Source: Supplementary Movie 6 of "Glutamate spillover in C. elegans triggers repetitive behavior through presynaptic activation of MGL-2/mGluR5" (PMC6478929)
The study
The authors remove the glutamate transporter GLT-1, which is expressed in the CEPsh glia around the worm's nerve ring, and test what this does to neuronal activity and to movement, both in freely exploring animals and after an aversive stimulus.

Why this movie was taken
It is an example from the mechanical touch assay in a glt-1(ok206) mutant; Supplementary Movie 5 is the wild-type counterpart. One first-day adult is on an NGM-agar plate freshly covered with a thin bacterial layer. A thinly pulled glass capillary with a blunted end is used to touch the anterior part of the body while the animal is moving forward or paused. Single greyscale view, with no fluorescent marker and no colour code. Images were taken at 5 frames per second and are presented at 4X speed. No clock, scale bar or labels are visible in the first and last frames; head and tail are not marked.

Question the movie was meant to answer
How does a glt-1 mutant move after a single touch to the anterior body?

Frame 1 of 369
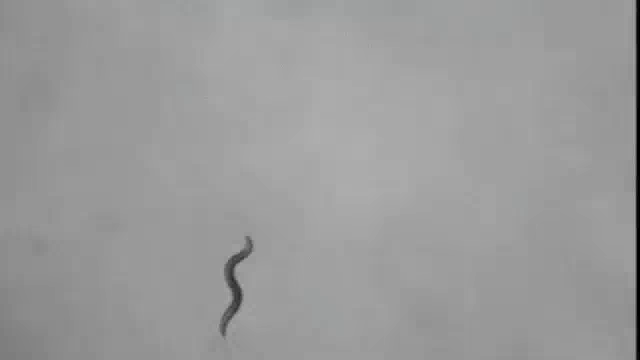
The animal is an adult glt-1 mutant whose body-wall muscles bend it in alternating dorsal and ventral waves, with motor neurons relaying the choice of forward or backward drive made by command interneurons. In work on other worms, light touch to the anterior body opens MEC-4 channels in the ALM and AVM neurons. These excite the backward circuit (AVD, AVA, AVE) and inhibit the forward one (AVB, PVC), so the worm backs away and later resumes forward travel, often after a turn. Glutamate is a major transmitter in the nerve ring, where CEPsh glia normally clear it through GLT-1. Without that transporter, glutamate probably lingers or spills onto neighbouring receptors, so one touch could plausibly produce an abnormally long or repeated response. The movie tests that at the level of behaviour; it cannot show glutamate or neuronal activity.

For now the worm looks unstimulated: no capillary is visible, and its body holds a smooth sinusoid of about one and a half bends, so the mutant can still generate a coordinated locomotor posture. The head is probably the blunter, paler end and the tail the end tapering to a fine tip, with the granule-filled intestine darkening the midbody. One frame cannot tell crawling from pausing, or forward from backward.

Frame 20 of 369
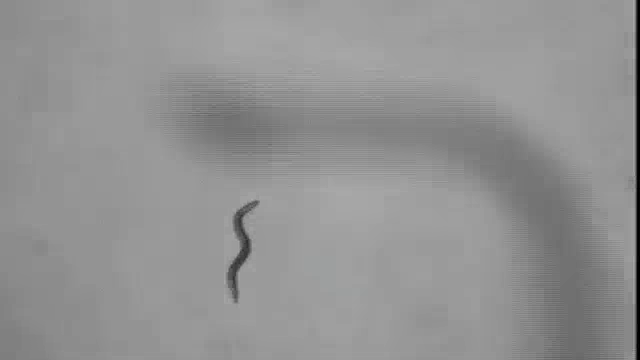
The mutant is crawling forward, so its forward circuit is driving the body wall before any touch. The blunter, paler end leads and the tapered end follows, which supports the earlier guess about which is the head. The head swings from one side to the other, and its muscles begin a new bend while older bends pass toward the tail. These bends stay almost fixed on the agar as the body slides through them, so the wave moves rearward along the worm at about the speed it advances, with little slip. It gains about 0.4 body length along its track in roughly 2.5 s, or 0.15 body length per second; about a third of the movie's frames are repeats, so each frame stands for roughly 0.13 s. AVB and PVC, acting through B-type motor neurons, normally drive this gait, so losing GLT-1 has not abolished it here.

The capillary has just arrived ahead of the head, blurred because it is still above the plate. No contact or reversal is visible, so this stretch is the pre-touch baseline.

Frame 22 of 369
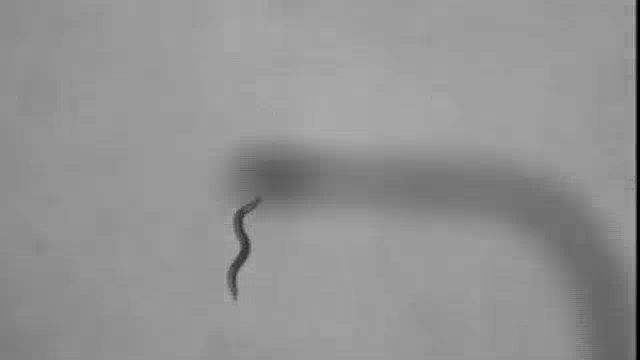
The worm is still in its forward run and has not yet answered the capillary. Head and tail both creep a few percent of a body length along the same track while the bends keep their shape, so the forward circuit probably still drives the body wall.

The blurred capillary has moved in over the tip of the head. Overlap seen from above is not contact, because the glass is still out of focus and the head is neither pushed aside nor withdrawn. The touch neurons have therefore probably not been loaded: in other work MEC-4 channels open when the cuticle is indented, and a tool hovering above the worm would not do that. An unseen light contact cannot be excluded, since a reversal takes a fraction of a second to show and this interval is no longer than that. Nothing here yet bears on GLT-1.

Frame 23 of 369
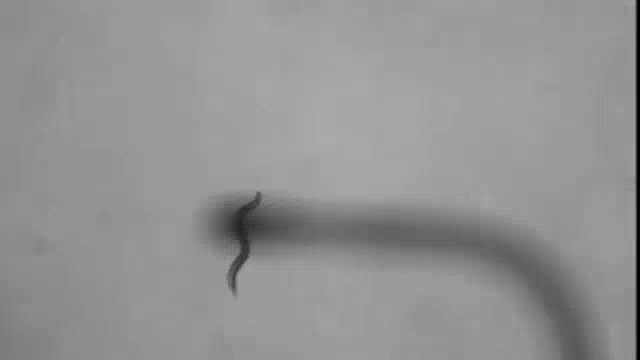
The worm is still running forward and has not switched to its backward circuit. In about 0.2 s, one original image, its head gains a few percent of a body length and its tail follows along the same track. The tip of the head now bends away from the line of the neck, so the head muscles are probably starting the next forward wave, although a first flinch cannot be ruled out from one frame.

The capillary has crossed from the head to the anterior body and looks darker and less blurred, so it is coming down toward the region served by the ALM and AVM touch neurons. The body there is neither dented nor pushed sideways, which leaves contact unproven. If the glass has just touched, the lack of a reversal is not yet a mutant defect, because the signal still has to pass through the command interneurons and motor neurons to muscle.

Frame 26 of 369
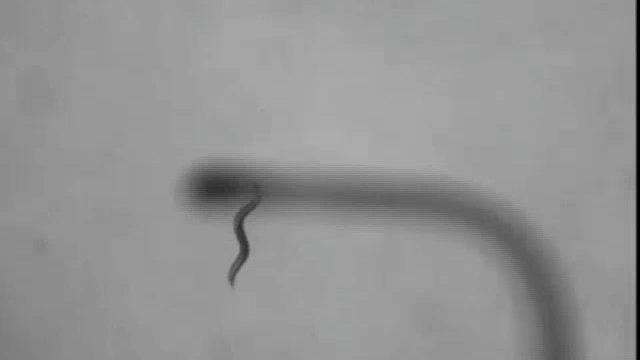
The mutant is still running forward, with no switch to the backward circuit. Head and tail both advance by about 6% of a body length in roughly 0.4 s, the same pace as before the capillary arrived, and the tail follows the track laid down by the body. The tip of the head swings steadily over to the opposite side, beginning a new bend while the older ones hold their place on the agar. This favours the start of the next forward wave over the flinch considered earlier, because a withdrawal would have shortened or stalled the head's advance.

The capillary's end has swept off the anterior body to beside the head, and its shaft now overlies the head tip. The glass remains blurred, and the body was neither dented nor dragged along with it, so the earlier reading that it was coming down to touch is weakened. ALM and AVM have probably not been driven effectively. If a faint contact did occur, it did not interrupt forward drive within this interval, and that alone says nothing about GLT-1.

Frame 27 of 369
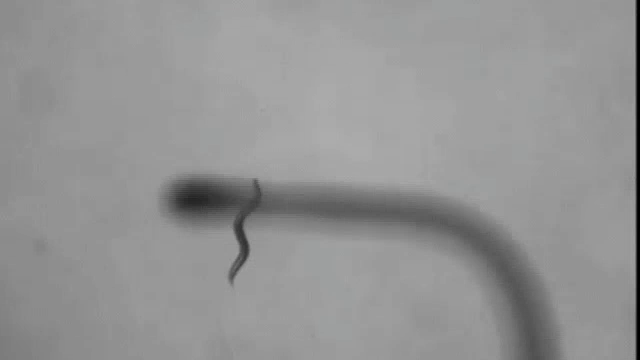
The mutant is still crawling forward, and its backward circuit shows no sign of having taken over. In about 0.2 s, one original image, head and tail each gain only a few percent of a body length. The tail follows the existing track, and the midbody bends keep their place on the agar. The head tip keeps extending toward the side it had just swung to, so the head muscles are probably still building the next forward bend.

The capillary's shaft now crosses the anterior body, but its blunt end lies off to one side. The worm's outline stays sharp and undistorted where the blurred glass overlies it, so the shaft is probably still above the animal and not loading ALM or AVM. This remains pre-touch baseline as far as can be seen. A contact within this last interval could still be too recent to show as a reversal.

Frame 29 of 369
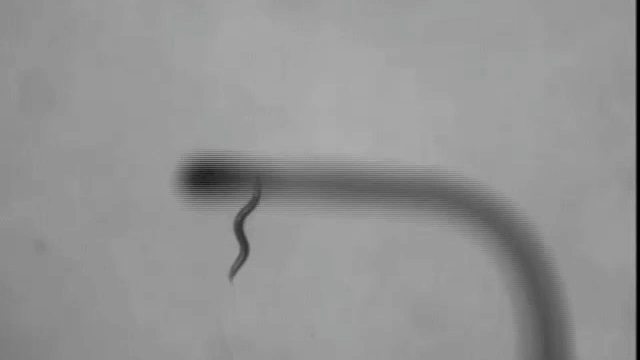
The mutant has not reversed and its forward run has not slowed. Head and tail gain about 3% of a body length in roughly 0.2 s, one original image, which is the pace it has kept since before the capillary arrived. The tail still follows the old track and the midbody bends stay in place, so AVB and PVC are probably still driving B-type motor neurons and nothing shows the wave running backward. The glass veils the head tip, so a small head movement could be missed.

The capillary has swept forward off the anterior body, leaving its blurred shaft over the head tip and its blunt end to one side. The body was not dragged or dented, and forward drive did not dip as the glass passed over it. A brief, light brush against the region served by ALM and AVM therefore remains possible but unproven, and any effect of losing GLT-1 is still untested.

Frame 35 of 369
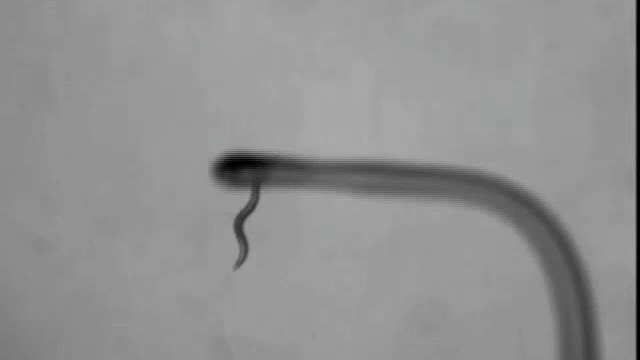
The mutant is still crawling forward, with no sign that the backward circuit has taken over. The tail gains about 11% of a body length in roughly 0.8 s, and keeps to the track while the midbody bends hold their place. This is the pace of the pre-touch run, so forward drive is steady as the glass comes nearer.

The capillary has become much sharper and its blunt end has been drawn back over the head, so the glass is now closer to the worm's plane. The head tip showed briefly beyond the glass before being covered again, and the visible neck is neither dented nor dragged. ALM and AVM may be about to be loaded, but contact is still unproven because the glass hides the anterior end. Continued forward movement therefore cannot yet be read as a weak touch response in the mutant.

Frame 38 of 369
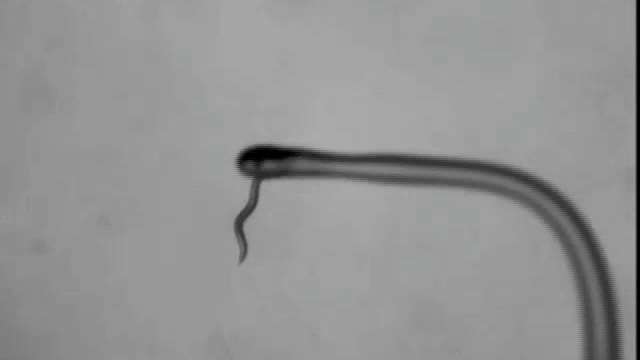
The mutant is still crawling forward, and its backward circuit shows no sign of having taken over. The tail gains about 7% of a body length in roughly 0.4 s. It follows the existing track, and the midbody bends hold their place on the agar. That is at least as fast as the earlier pace, so B-type motor neurons are probably still passing the forward wave along the body.

The capillary has come nearly into focus, and its blunt end has drawn back until it lies over the worm's anterior end, so the glass is now close to the animal's plane. This is the strongest candidate so far for loading ALM and AVM. The neck emerges from under the glass without a kink or sideways push, however, and the head is hidden, so contact remains likely but unproven. If touch began in the last frame or two, the command interneurons may not yet have had time to reverse the body.

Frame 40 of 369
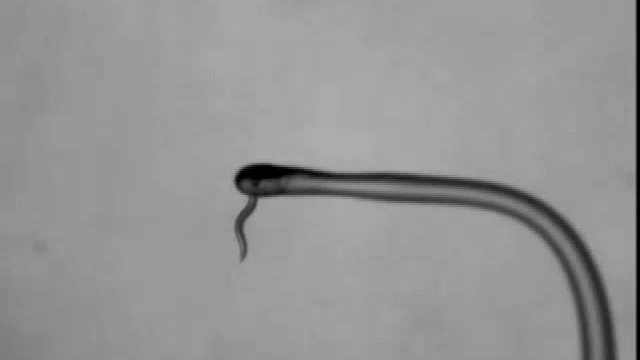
The mutant has not reversed. The tail still creeps forward along its track, and the midbody bend stays fixed on the agar, so the backward circuit has not visibly taken over the body wall. The tail gains about 2% of a body length in roughly 0.2 s, one original image, which lies within the step-to-step variation of the run so far.

The capillary has moved tailward much farther than the worm has moved, so its sharper blunt end now covers more of the anterior body, where the ALM and AVM endings lie. Contact is therefore more likely than in the last note. However, the body leaves the glass without a kink or drag, and the head is hidden, so a head withdrawal could be missed. If MEC-4 channels have just opened, AVD and AVA may be being recruited now. Nothing yet separates this mutant from wild type.

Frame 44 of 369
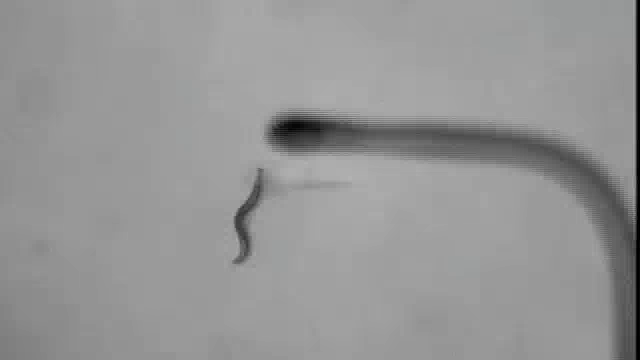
The mutant has probably switched from its forward to its backward circuit. Its tail, which had been following the head, first backs away from the glass by several percent of a body length. It then curls into a new bend, and the thicker posterior body now lies where only the fine tip had been. The midbody bend stays nearly fixed on the agar, as expected if the wave now starts at the tail and the body slides backward through it. A passive push is less likely, since the tail keeps reshaping as the capillary lifts away.

The timing, and a faint streak on the plate where the glass lay (possibly a lawn imprint or an image remnant), make contact likely. ALM and AVM were then probably activated; in other work they couple electrically to AVD, which with AVA drives A-type motor neurons. The mutant can therefore apparently start an escape without GLT-1. Any excess should show in how long it backs up and whether it reverses again.

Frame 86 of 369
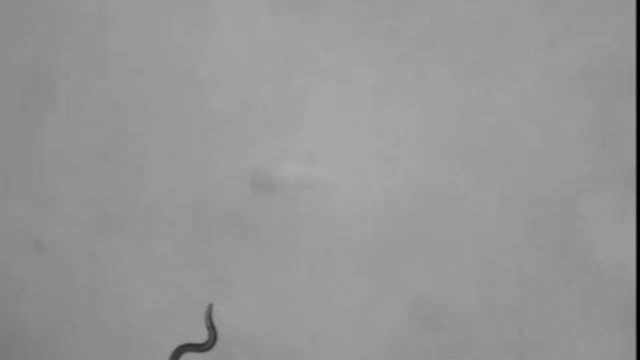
The mutant has made a sustained escape reversal, so the backward circuit held control well beyond the touch. The worm travels tail-first by about 1.6 body lengths along its track in roughly 5.6 s. Its head trails and bends to alternate sides as waves run forward along the body, as expected when AVA drives A-type motor neurons. The glass is gone by the first second or so, so ongoing touch is not maintaining the reversal. The mark left where it lay persists, making a dent in the lawn or agar more likely than an image remnant and strengthening the case for real contact.

Most of the travel comes early, at about 0.4 body length per second, more than twice the forward pace before touch. In the last 1.6 s the neck still slides back along the track, but at only about 0.12 body length per second, while the head tip swings sideways. Backward drive is therefore weaker but not yet gone. Lingering glutamate could prolong the reversal, but its length in one mutant is not by itself evidence of a defect.

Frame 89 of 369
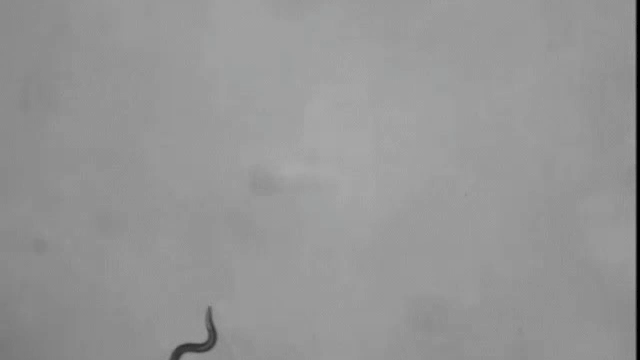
The mutant is still backing, only slowly, so its backward drive has weakened but its forward circuit has not taken over. Over roughly 0.4 s, the head and neck withdraw by about 4% of a body length along the track already laid, while the anterior bends stay in place on the agar. That is about a quarter of the speed of the early escape and continues the slowing seen in the last note.

Because the neck slides along its old track rather than shortening or swinging aside, residual backing with A-type motor neurons weakly driven fits better than a pause. No deep ventral bend or forward head advance has begun, although the hidden tail could be moving differently. Reversals in other worms often slow in this way while AVA activity falls and AVB drive recovers, so the slowing is not in itself a sign of lost GLT-1.

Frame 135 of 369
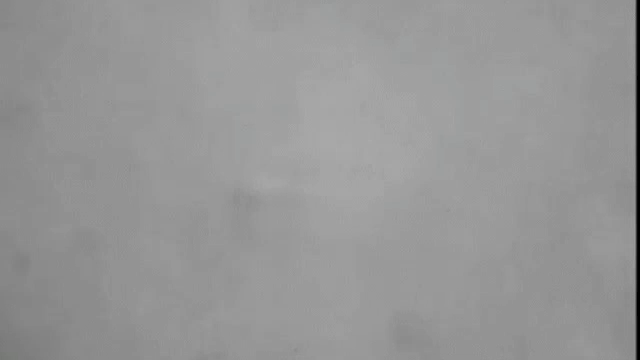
The mutant stays in reverse throughout, so its backward circuit has slowed and then strengthened again without handing over. The head retracts around the bend already occupied by the body and leaves the field tail-ward, as expected if A-type motor neurons still drive the body backward along its track. The retreat falls to about 0.06 body length per second for a second or two, then quickens to about 0.25 before the worm is lost from view some 5 s after the last note, while the lawn marks stay put.

Backing has now been watched for about 11 s and 2.3 body lengths after a touch that ended almost at once, with no forward run visible between its phases. AVA and AVE may have been re-excited by glutamate lingering without GLT-1, but the movie cannot show that, and a wild-type comparison is still needed.

The worm is now out of view, and the lawn marks have shifted together, so the plate or camera moved; its current direction is unknown.

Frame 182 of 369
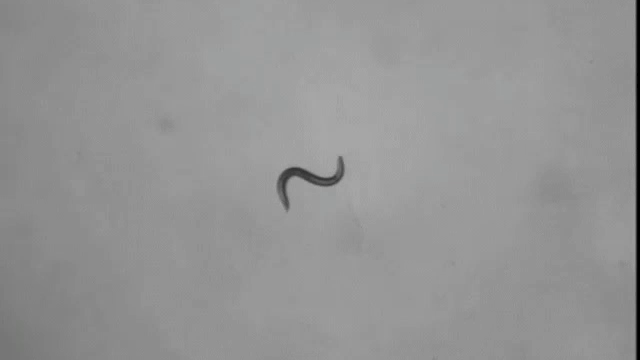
The mutant has left reverse and is running forward, so its forward circuit has regained control of the body wall. The blunter end leads with side-to-side swings while the tapered tail follows the track just laid. Bends pass tailward and stay nearly fixed on the agar, as expected when AVB and PVC drive B-type motor neurons. Once the plate is still, the worm gains about one body length along its track in roughly 3.3 s. That is about 0.3 body length per second, twice its pace before touch. In other work, wild-type worms also run faster for minutes after a touch-evoked reversal [PMC8932558], so this probably reflects post-escape arousal rather than lost GLT-1.

The switch happened off camera, but the worm is already moving forward when it reappears, so the reversal lasted between about 11 and 14 s. Measured against the plate marks, its head then passes within about a fifth of a body length of where it was last seen, pointing roughly the same way. A full omega turn off camera is therefore unlikely, although touch-evoked reversals this long often end in one in other worms [PMC3614513].

Losing GLT-1 has not locked this animal in reverse. If glutamate spillover recurrently excites AVA, as the study's premise might predict, spontaneous reversals should now interrupt this run; none is visible yet.

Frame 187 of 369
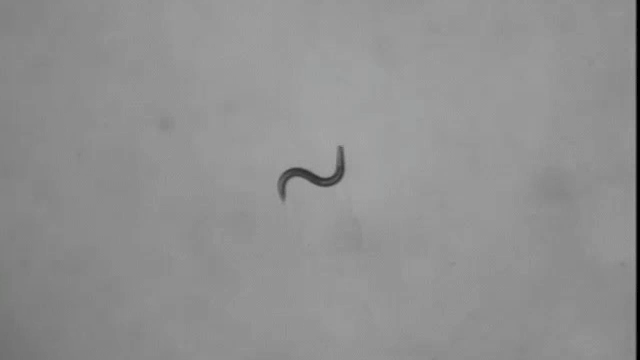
The mutant's forward run has stalled, so forward drive is probably being interrupted. Over the first 0.4 s or so, the tail followed its track by about 10% of a body length, while the head extended and its tip flicked to the opposite side. Over the next 0.2 s, the tail stopped and perhaps slipped back by 1–2%, within measurement error. The hooked head tip straightened without gaining ground, and the midbody bends stayed put.

Two readings remain. The worm may simply be pausing while the head muscles make a small exploratory swing, or AVA may be starting to suppress AVB drive before a second, spontaneous reversal. No capillary is visible, so a reversal now would have no obvious new trigger. It would fit repeated excitation of the backward circuit by poorly cleared glutamate, but wild-type worms also pause and reverse spontaneously. A clear tail-first movement is needed to decide.

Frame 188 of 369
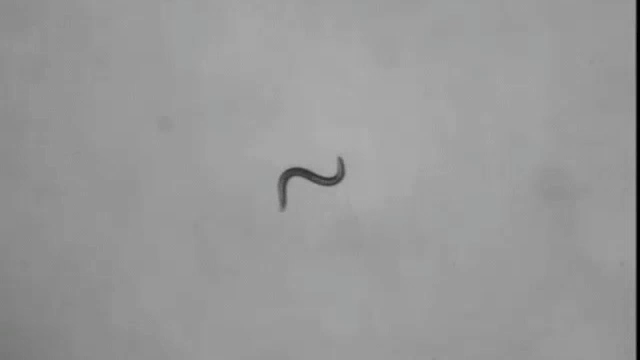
The mutant has probably begun a second reversal, so the stall now looks like the handover from forward to backward drive rather than a simple exploratory pause. The blunter, paler end taken as the head withdraws by about 8% of a body length while the tail pushes out by a similar amount. The midbody bends stay in place on the agar, as do the plate marks, so the worm is sliding tail-first through its own bends rather than being carried by a plate shift. At one original image, 0.2 s, this is faster than either forward run and close to the speed of the first escape, which fits a sudden recruitment of AVA and A-type motor neurons.

No capillary is visible, and the touch was about 19 s ago, so the reversal is probably spontaneous. Recurrent excitation of AVA by poorly cleared glutamate predicts such events, but wild-type worms also make them. The ends are less distinct in this softened image, so the direction needs continued tail-first travel to confirm it.

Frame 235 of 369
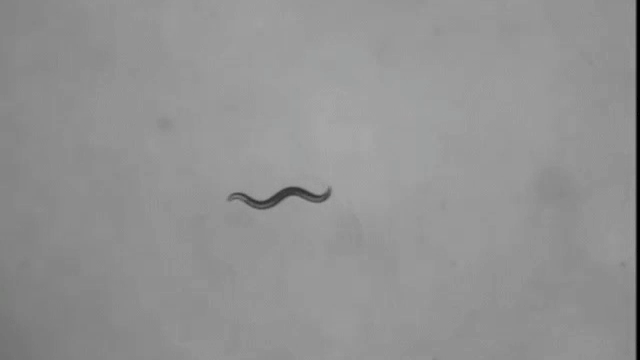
The mutant reversed twice in quick succession, with a short forward run between, then reoriented with a deep turn. The reversal caught in the last note went on for about another 0.5 s and 13% of a body length, reaching roughly a quarter of a body length before the head swung across to the other side. The head then led for about 0.4 body length in 1.6 s. The backward circuit broke in again for about 1 s: the head drew back toward its last bend while the tail pushed out by another quarter of a body length. The bends stayed fixed on the agar, so this was backing and not a pause.

The head then folds back beside the body and leads out as the tail follows round the loop within about 2 s, leaving the worm crawling nearly opposite to its earlier heading. This resembles an omega turn, which in other work is attributed to RIV and SMD head motor neurons [PMC3614513]; ventral cannot be told from dorsal here.

All this happens about 19–26 s after touch, with no capillary visible. Two brief reversals separated by less than 2 s fit recurrent excitation of the backward circuit by poorly cleared glutamate, but wild-type worms also reverse and turn spontaneously.

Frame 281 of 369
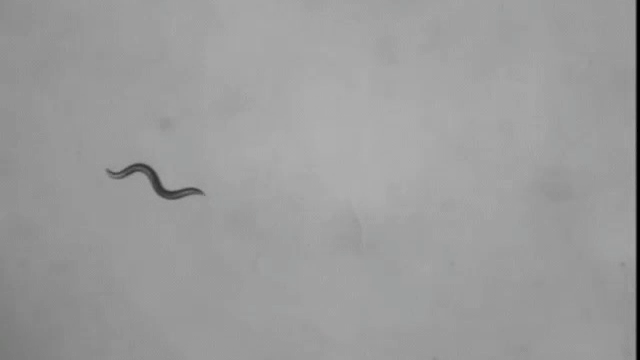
The mutant's forward circuit has held control for this whole interval, carrying the worm steadily away from its turn. It gains about one body length in a straight line, and 1.3 along its track, in roughly 6 s. At about 0.22 body length per second this is slower than the run straight after the escape but still above its pre-touch 0.15, so any post-escape arousal may be fading without being over.

A bend formed behind the head stays fixed on the agar while the body slides through it, reaching the tail about 2 s later. B-type motor neurons are therefore probably passing an intact wave rearward. The anterior bends deepen after the first few seconds and the track veers gently, suggesting that head motor neurons are steering without another sharp turn.

No reversal is evident at any step. About 32 s after touch, this uninterrupted run argues against constant excitation of AVA by uncleared glutamate, but not against intermittent episodes.

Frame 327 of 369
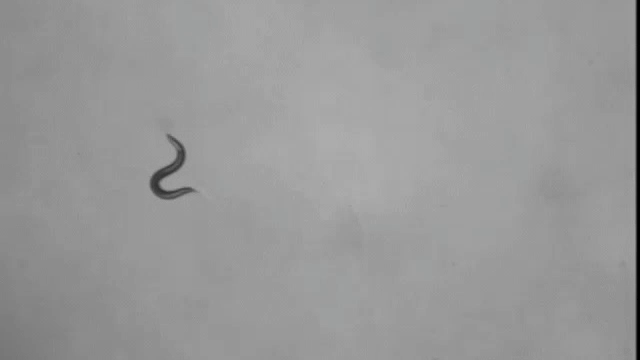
The mutant's backward circuit has broken in again, ending the forward run about 33 s after touch with no capillary in view. After another 0.8 s or so of forward travel, the head withdraws and the tail backs about a quarter of a body length over old ground in about 1 s. Forward drive then returns for about 0.7 s, carrying the worm forward by about 17% of a body length with a bent head, before it backs again, by about 40% in 1.5 s. The bends and plate marks stay fixed throughout, so these are two active reversals, probably with AVA driving A-type motor neurons each time.

The head then folds sharply toward the tail and leads out of a deep bend as the tail follows round it. Within about 2 s the worm is travelling forward on a heading roughly perpendicular to the old one. This pair of reversals ending in a sharp turn repeats the sequence of the earlier reorientation, although the body does not close into a full omega.

Its recurrence supports intermittent rather than constant re-excitation of the backward circuit, as poorly cleared glutamate might produce. Wild-type worms also make such manoeuvres, so only their comparative frequency could implicate GLT-1.

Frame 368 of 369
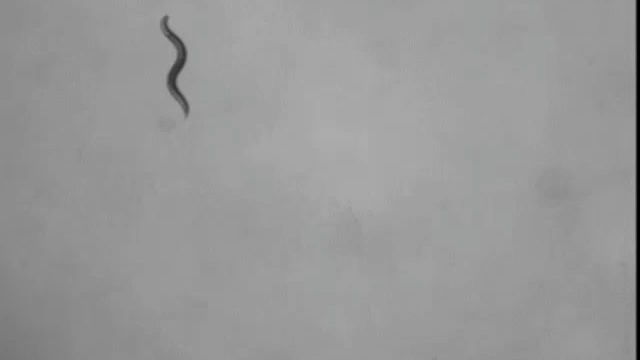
The mutant's forward circuit has resumed uninterrupted control after the second reorientation, carrying the worm head-first about one body length in roughly 5.5 s. Its deep turning bend stays at the same place on the agar while the body slides through it, and the tail has cleared it within about 2 s. Shallower, regular bends follow as the head swings side to side about every 2.7 s, so head motor neurons are probably starting each bend and B-type motor neurons passing it rearward.

No stall or reversal is evident. Over about 43 s after touch, the mutant made one long reversal and then four much shorter ones, in two pairs that each ended in a sharp turn, with forward runs between. Intermittent re-excitation of AVA by poorly cleared glutamate would fit this sequence, and the intact gait suggests that any defect lies in switching rather than wave generation. One animal cannot establish that GLT-1 loss is the cause.

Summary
In other work, anterior touch excites ALM and AVM, shifting control from the forward circuit (AVB, PVC, B-type motor neurons) to the backward one (AVD, AVA, A-type) [PMC3614513]. CEPsh glia normally clear glutamate around these nerve-ring circuits through GLT-1, which this worm lacks. About a third of the frames are repeats, so the 369 frames cover about 49 s. The mutant crawled forward with an intact gait until probable contact at about 5.2–5.5 s. It was backing by 5.5 s and continued after the glass had gone, fast at first, slowing near 12–14 s, then quickening until it left view near 17 s, after about 2.3 body lengths. It was running forward on roughly its old heading by 19.5 s. It then made two brief reversals (from 24.8 and 27.5 s) and a deep turn, ran forward from about 30 s, reversed twice more (from 38.2 and 40.1 s), turned sharply, and crawled forward to the end. Glutamate and neuronal activity were not visible.

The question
Largely answered for this animal. After one probable anterior touch it reversed promptly and for about 11–14 s (frames 42–126, end off camera). With no visible new touch it then reversed four more times: about a quarter of a body length (frames 187–192), another quarter (207–214), a quarter (288–295) and 40% (302–312). Each pair ended in a sharp turn, with forward runs between (frames 147–185, 235–287, 314–368). Contact itself was hidden by the glass (frames 38–43), although the rapid reversal and persisting lawn mark support it. In the wild-type counterpart, Supplementary Movie 5, touch is followed by a single reversal of about 5 s and 1.7 body lengths, a hesitant restart, then a forward run with no further reversal before the worm leaves view about 22 s later. The mutant's longer and repeated backing contrasts with that, but one animal of each genotype cannot show that GLT-1 loss caused it.

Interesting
First, backing came in bouts. The escape fell from about 0.4 to 0.06 body length per second and re-accelerated (frames 49–126), and the later reversals came in pairs separated by less than 2 s of forward travel. AVA may be re-excited before its activity fully decays. The speed changes are measured, the cause is a guess. Imaging calcium in AVA and AVB alongside a glutamate sensor on AVA could test it, with GLT-1 restored in CEPsh glia.

Second, both pairs of short reversals ended in sharp turns (frames 214–230, 311–327), whereas the long escape was followed by forward travel on roughly the old heading. In other work longer touch-evoked reversals are the ones that usually end in omega turns [PMC3614513]. Uncleared glutamate may uncouple turning from reversal length. Few events make this weak, and the wild-type worm here also resumed without an omega turn; score reversal–turn coupling in touched and untouched mutants and wild types, and in glt-1 doubles lacking nmr-1, glr-1 or mgl-2.

Third, the run after the escape was about twice as fast as before touch (0.3 against 0.15 body length per second), then eased to 0.22 (frames 157–182, 237–281). The wild-type worm also ran faster after its escape than before, and such arousal is known after tap [PMC8932558], so it probably does not need GLT-1. Tracking speed against sham approaches and in touch-insensitive mec-4 worms would test whether touch causes it.

